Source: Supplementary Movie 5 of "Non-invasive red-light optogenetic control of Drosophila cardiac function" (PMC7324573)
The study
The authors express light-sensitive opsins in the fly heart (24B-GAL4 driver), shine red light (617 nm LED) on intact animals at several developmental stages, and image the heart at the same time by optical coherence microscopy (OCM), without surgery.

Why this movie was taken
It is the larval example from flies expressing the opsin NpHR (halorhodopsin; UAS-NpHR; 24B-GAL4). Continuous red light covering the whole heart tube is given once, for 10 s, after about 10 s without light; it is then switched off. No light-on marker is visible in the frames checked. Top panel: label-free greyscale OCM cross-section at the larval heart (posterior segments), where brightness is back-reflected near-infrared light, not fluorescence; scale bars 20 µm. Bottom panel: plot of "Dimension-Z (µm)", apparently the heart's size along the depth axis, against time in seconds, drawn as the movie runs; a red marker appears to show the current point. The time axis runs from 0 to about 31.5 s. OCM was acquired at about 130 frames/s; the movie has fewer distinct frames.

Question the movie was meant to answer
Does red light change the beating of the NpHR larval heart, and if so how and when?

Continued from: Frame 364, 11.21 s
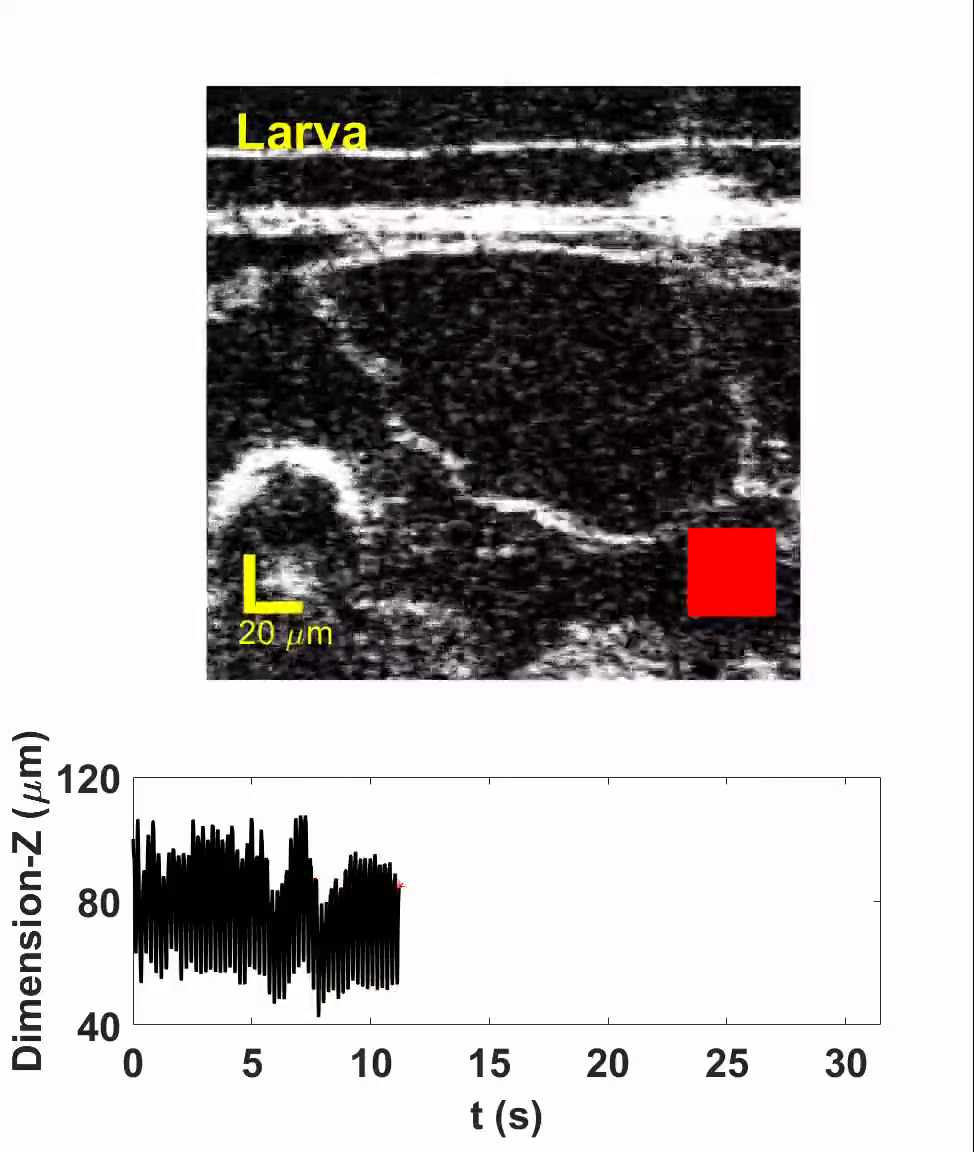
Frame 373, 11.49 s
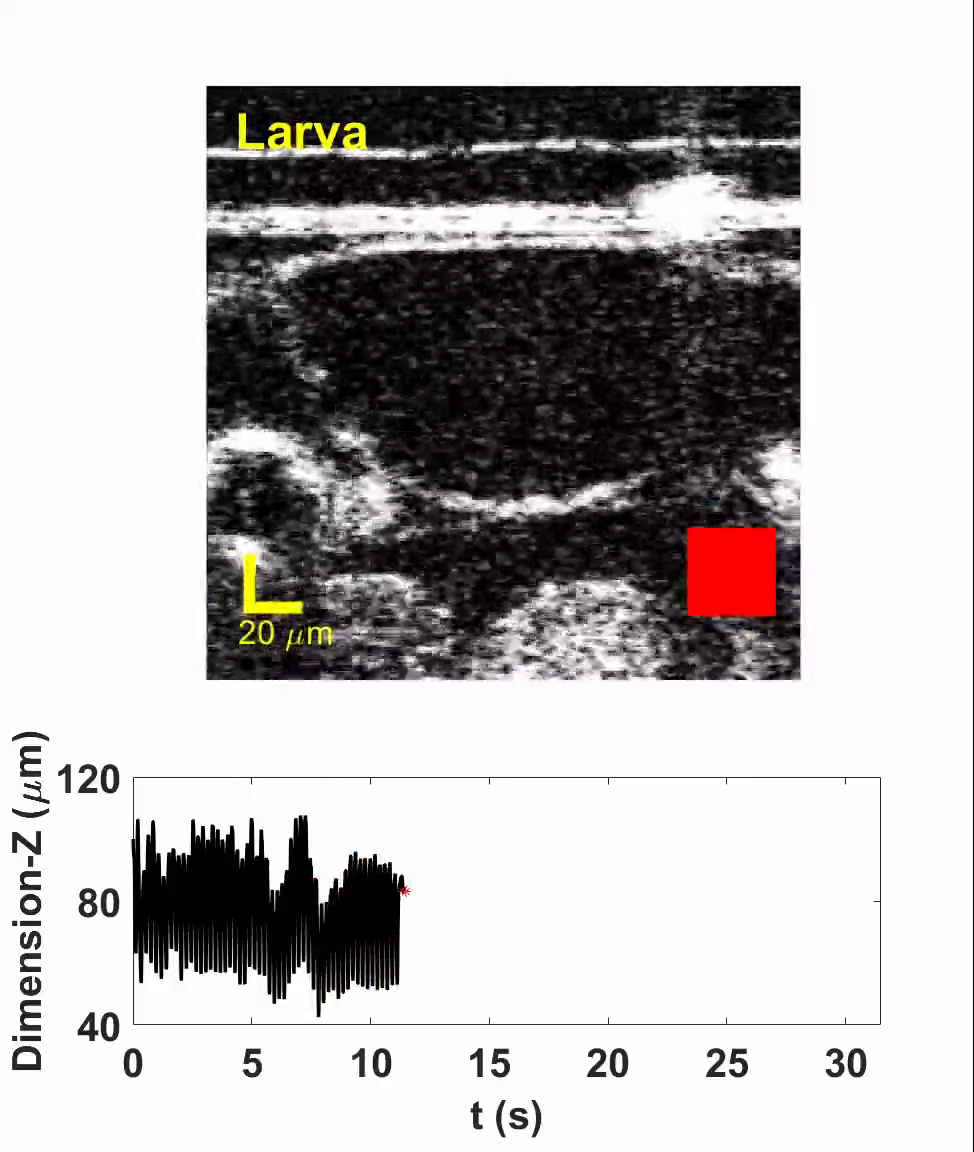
The heart has missed its first beat, within about 0.3 s of the light marker appearing. The last trough came just before 11.21 s, and at 4-5 beats per second another was due by about 11.4 s. Instead, depth rose to about 88 µm and eased to 83 µm. None of the earlier dark-period beats paused like this, so the timing fits NpHR chloride pumping hyperpolarizing the cardiomyocytes below threshold. One section cannot show whether the pacemaker is silent or only its spread is blocked, and one missed beat does not yet prove sustained arrest.

The cardiomyocytes are not just held still: they keep relaxing. The visible flank moves outward until it nears the probable trachea, and the floor becomes a shallow bowl, so the lumen probably widens while depth slips slightly. Elastic recoil, lateral attachments and continued filling could do this. The roof also presses closer to the cuticle and deeper tissue rises, so relaxing 24B-driven body-wall muscle or a shifted section may contribute.

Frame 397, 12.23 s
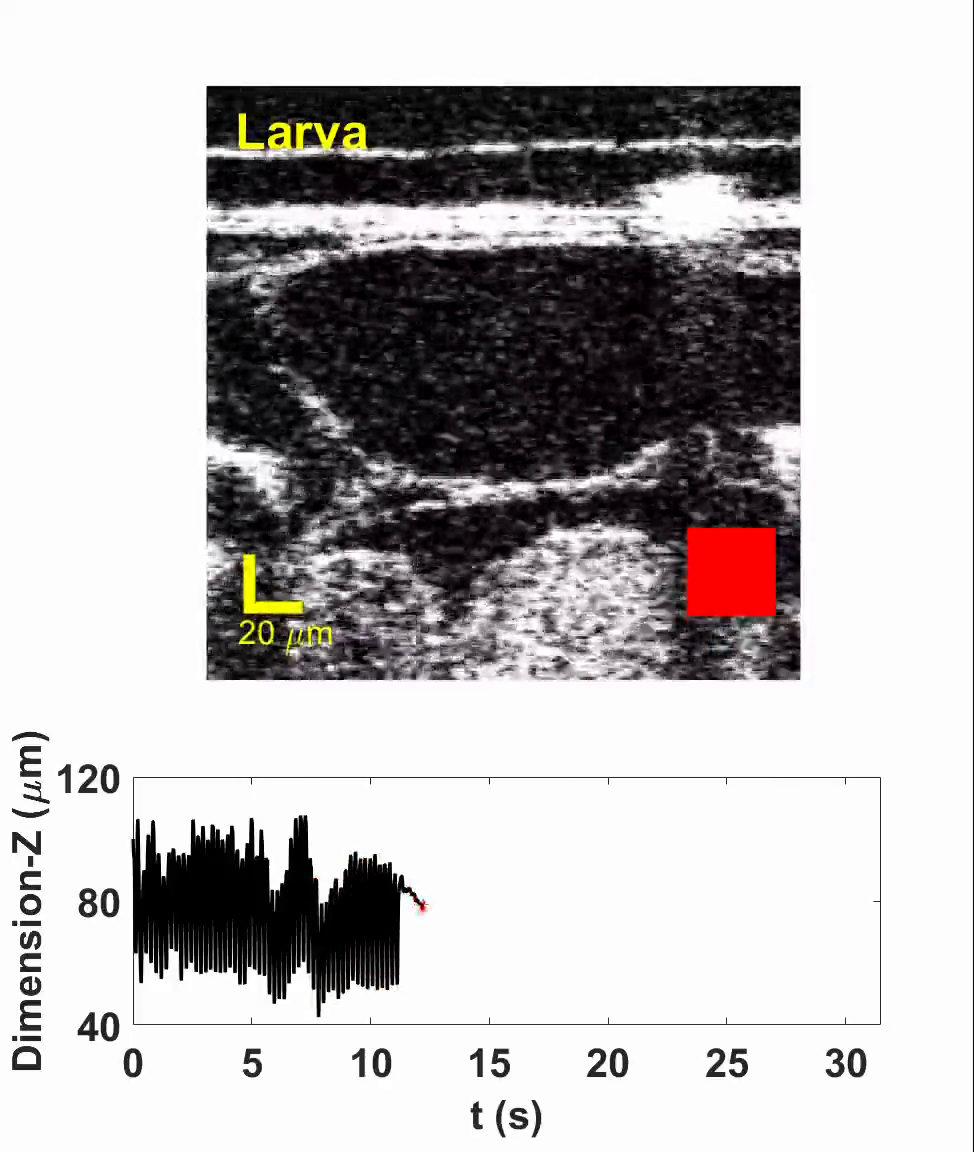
The larval heart is now in sustained arrest, with its cardiomyocytes relaxed. About 1 s has passed since the light marker appeared, long enough for four or five beats, yet no systole has occurred. This supports NpHR holding the cells below threshold better than a single missed beat could, although a response to light without opsin is not excluded here.

The arrested tube is not quite still: depth stays near 83-84 µm until about 11.9 s, then slips to about 78 µm. Cardiomyocyte contraction is an unlikely cause, because systole took off some 35 µm within a fraction of a beat and drew the flanks in, whereas now the flank stays out and the wall thin. Meanwhile, deeper tissue, perhaps fat body or gut, rises toward the heart's floor, narrowing the space between them, and the probable trachea moves away from the flank. The viscera may therefore be pressing the slack tube flatter as 24B-driven body-wall muscles also relax. Hemolymph leaving the heart or a shifting section could contribute.

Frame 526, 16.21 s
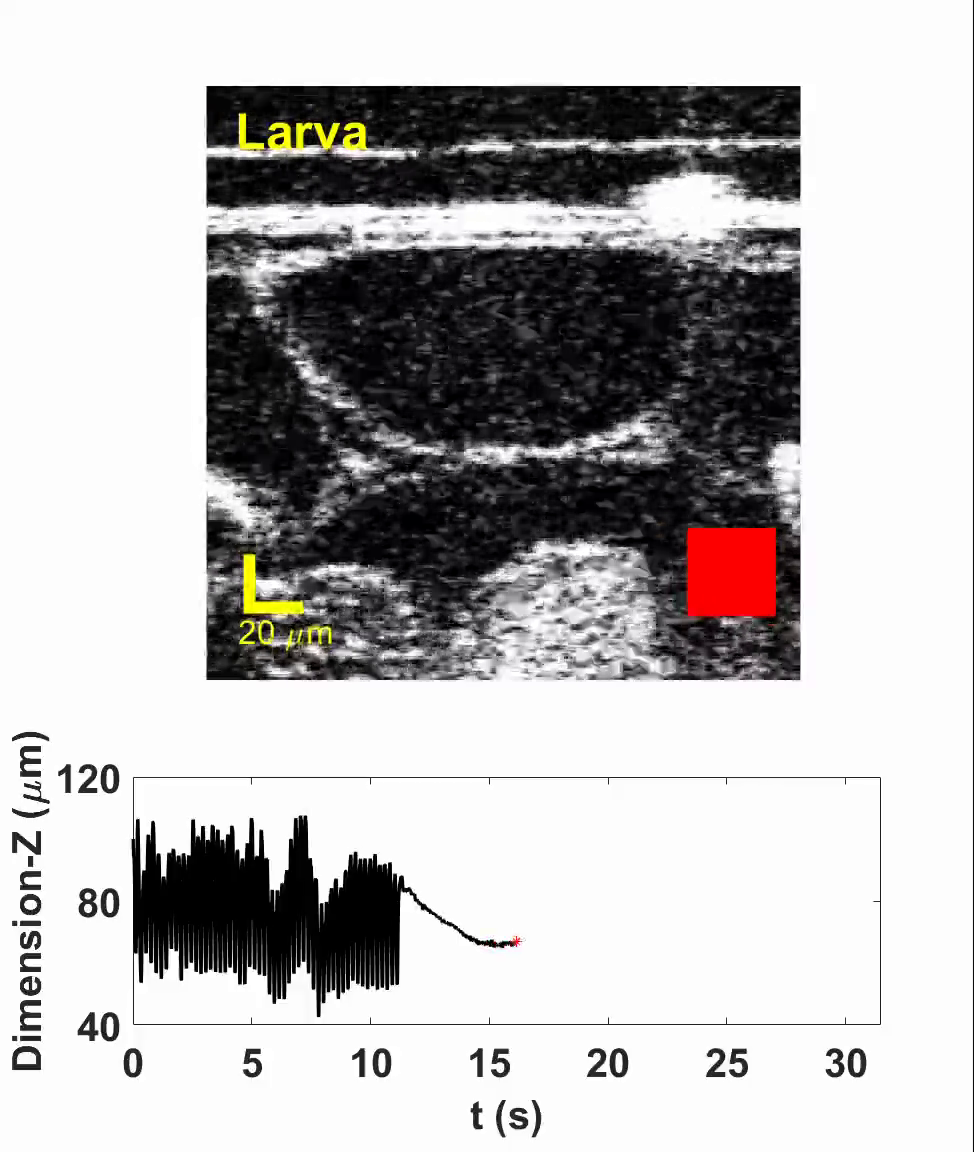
The larval heart remains arrested after about 5 s of light, missing some 20-25 expected beats, while the slack tube slowly empties toward a new resting size. Depth falls smoothly from about 78 to 66 µm by roughly 15 s, then levels off, above the recent systolic troughs of about 52 µm. The floor rises by about 12 µm and the lower flank slants inward, while the dorsolateral corner stays drawn out, so the visible lumen loses about a sixth of its area mainly through lost depth.

The gap between the heart's floor and the deeper tissue more than doubles as the floor rises, so viscera pressing the tube flatter does not explain this continuing decline. Hemolymph is more probably draining as pressures equalize and the wall recoils elastically; without beating, nothing refills the heart dynamically. The plateau would then be passive equilibrium between wall elasticity, lateral attachments and hemolymph pressure. A slow rise in cardiomyocyte tone or altered body-wall tension could contribute, but no rhythmic contraction is visible, which fits continued NpHR inhibition.

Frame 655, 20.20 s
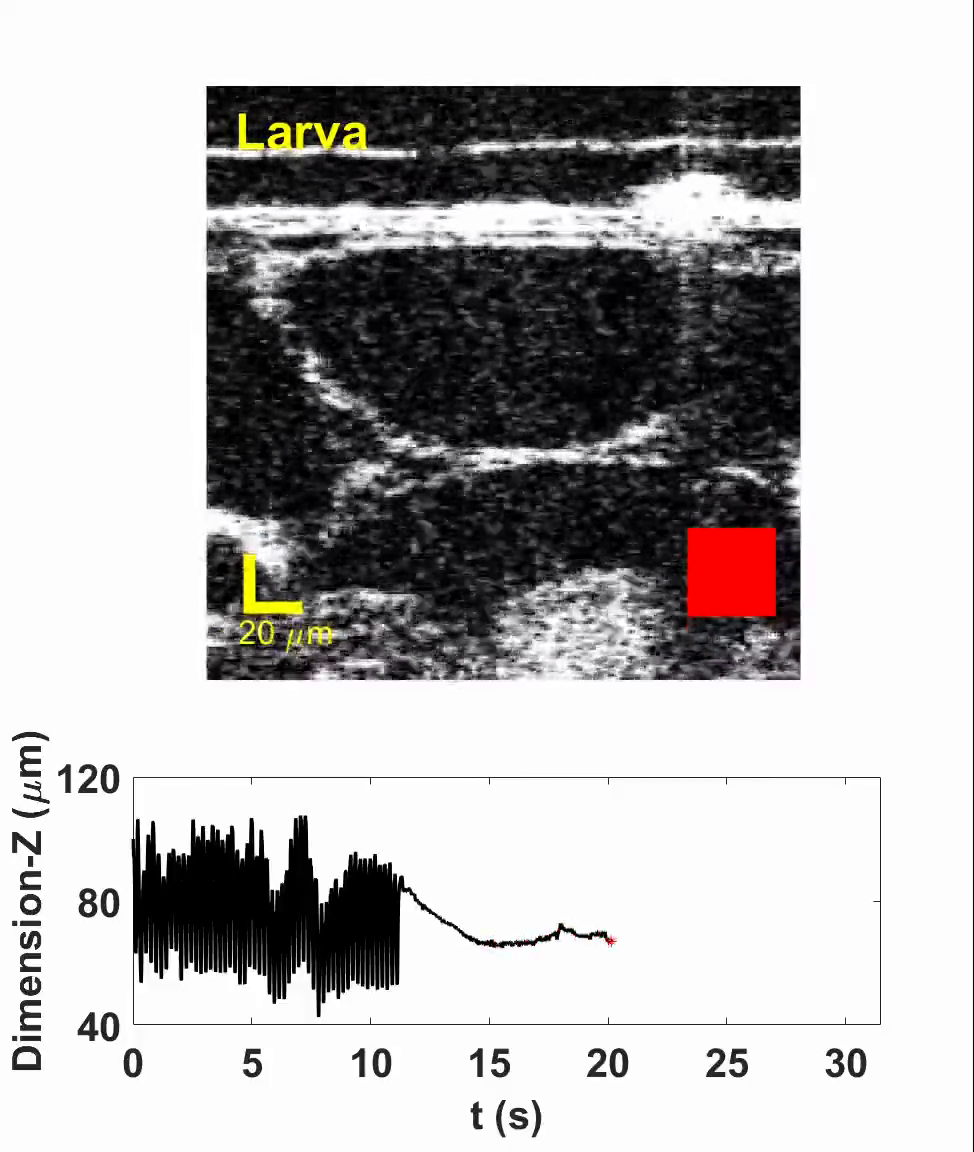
The larval heart stays arrested for about 9 s under light, missing roughly 36-45 expected beats. NpHR inhibition therefore shows no sign of failing: neither a restored rhythm nor an isolated full contraction breaks through.

The slack tube still drifts. Depth creeps from about 66 to 69 µm, steps up to roughly 72 µm near 18 s, then settles back to about 67 µm by 20.20 s. The step is an enlargement, so it is unlikely to be local systole, which removed some 35 µm; hemolymph shifting along the vessel or body-wall movement is more likely. My 16.21 s plateau was thus only approximate.

The surroundings also shift: the deeper tissue sinks by about 10 µm and the probable trachea moves deeper and inward, while the cuticle hardly moves. The heart's floor and strand do not follow them fully, so the roof and lateral attachments probably hold the heart in place. Visceral movement or relaxing 24B-driven body muscle could cause this, though a shifted section remains possible.

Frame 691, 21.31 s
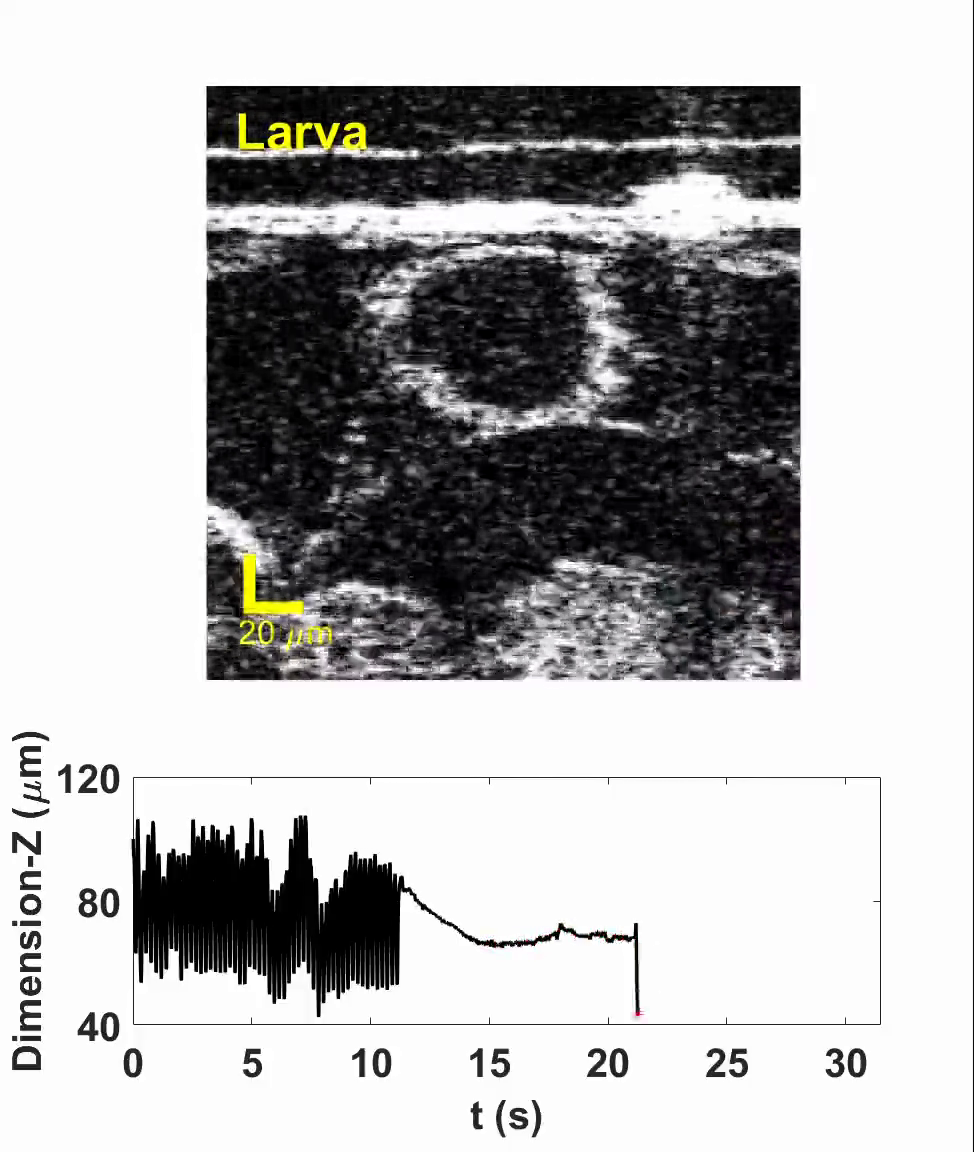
The larval heart has contracted almost as soon as the light went off, so its arrest is reversible. The light marker is still present at 21.19 s, after about 10 s of light, with the lumen wide and slack near 68 µm. At 21.25 s the marker is gone and both flanks are already drawn in, and by 21.31 s the cardiomyocytes have squeezed the tube into a thick-walled ring about 44 µm deep. Stopping NpHR's chloride pumping probably let the membrane depolarize to threshold within less than a tenth of a second, sooner than a full dark beat period, which suggests rebound excitability or accumulated chloride helped. The contractile machinery evidently stayed ready throughout.

Depth rose briefly to about 72 µm before plunging, which supports the idea that the flanks draw in first and round the tube. Lumen width roughly halves, so depth alone understates ejection. The trough is below the recent 52 µm, perhaps because this beat began from a partly emptied heart, though stronger contraction is possible. The strand still spans toward the probable trachea, as a tether would. One systole does not yet show restored rhythm.

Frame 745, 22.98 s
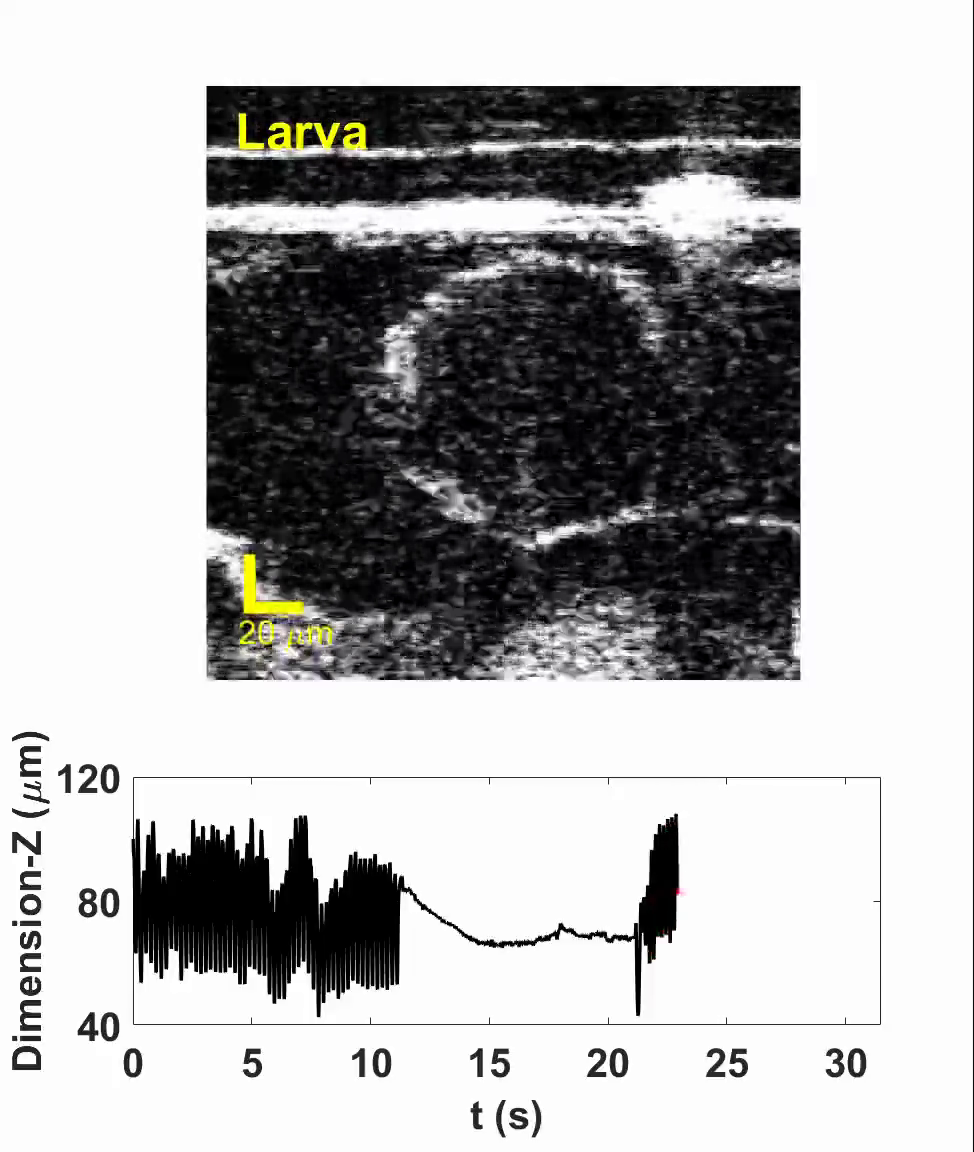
The larval heart has regained repetitive beating, and it does so faster than before the light. In darkness the tube repeatedly opens and squeezes at about 6.1 beats per second in the first second after light-off, easing to about 5.7 by 22.98 s, against a dark baseline of 4.8. NpHR inhibition is thus reversible at the level of rhythm, but the pacemaker overshoots. Rebound excitability would fit, and so would chloride loaded during the light: in larval fly muscle chloride's equilibrium potential lies above rest (PMC6789470), so its exit would depolarize the cells.

The heart is also refilling beat by beat despite shorter diastoles. Peaks climb from about 80 to 107 µm, while troughs go from about 44 µm on the first beat to 60-67 and then about 67-73 µm. Each diastole probably admits more hemolymph than the next systole ejects. The peaks only match the earlier dark maximum, but troughs this high are new in sustained beating, and depth shortening is now about a third. Incomplete ejection at the faster rate, weaker contraction or a shifted section could explain that.

The strand now meets the floor at a downward point while the flanks draw in (22.14 and 22.98 s). This strengthens the tether idea, and pull there may keep depth large as the lumen narrows.

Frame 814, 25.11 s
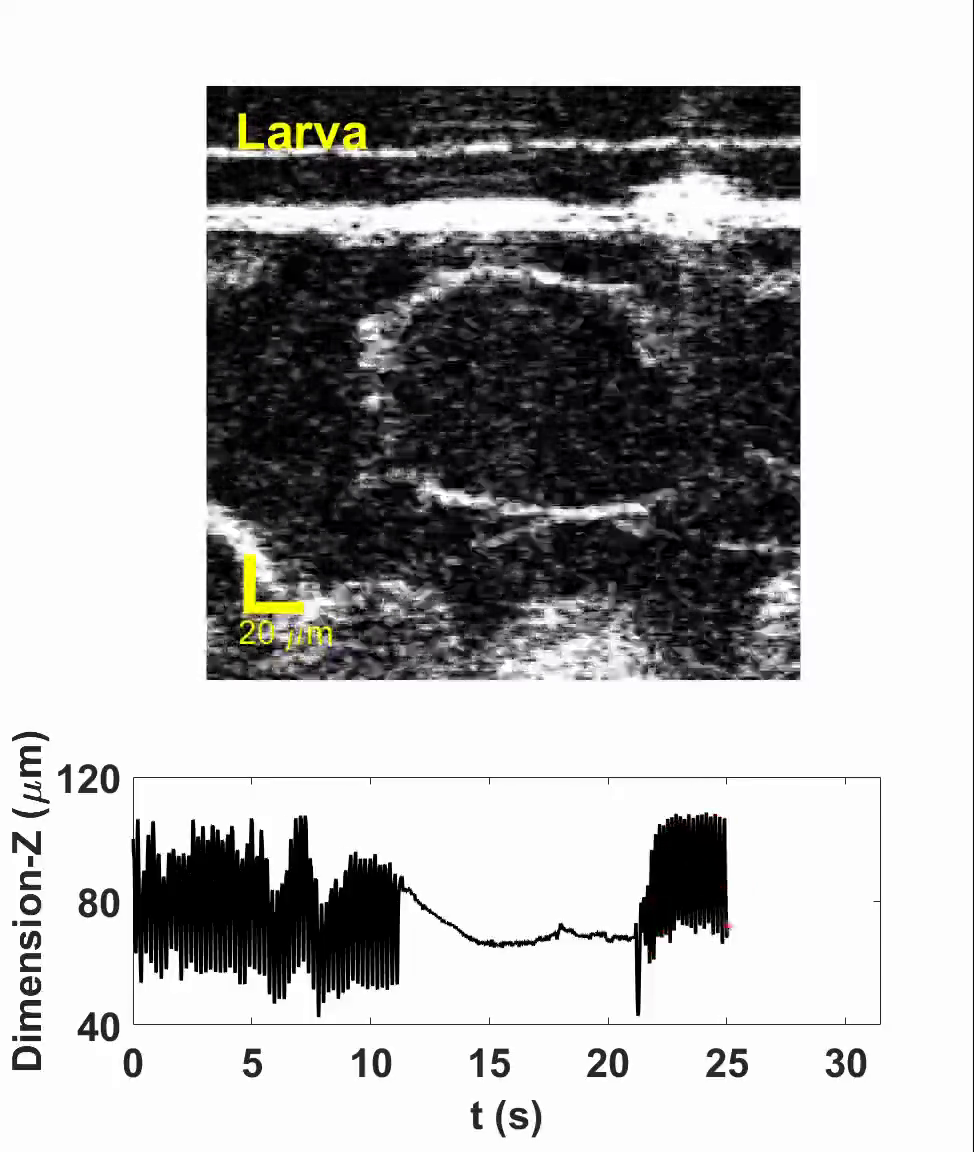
The larval heart has stopped refilling by about 4 s after light-off, so its filling and ejection probably balance again, but its rhythm is still settling. The beat slows smoothly from about 5.7 to 5.15 per second, against 4.8 before light, so the overshoot is fading gradually, as expected if ion gradients or pacemaker currents recover over seconds. Depth peaks level off near 107 µm and troughs mostly near 70-73 µm, the latest dipping to about 67 µm, with no pause. The mechanics have not returned to baseline either: depth shortening is about a third, against 40-50% in darkness before light. The shorter beat may leave less time to empty, or the cardiomyocytes may contract less forcefully or against a fuller heart. The shallow dark spells show that loading varies without light, and the probable trachea has not returned to its pre-light place, so a changed body posture or section could also contribute.

The wall still cycles from compact, thick-walled rings (23.35-23.69 s) to large open lumens (24.03-24.77 s), in different beats. At 25.11 s, just past a trough, the thin floor has lifted clear of part of the strand. The strand is therefore at most a loose tether here, which weakens my idea that its pull keeps depth large at the troughs.

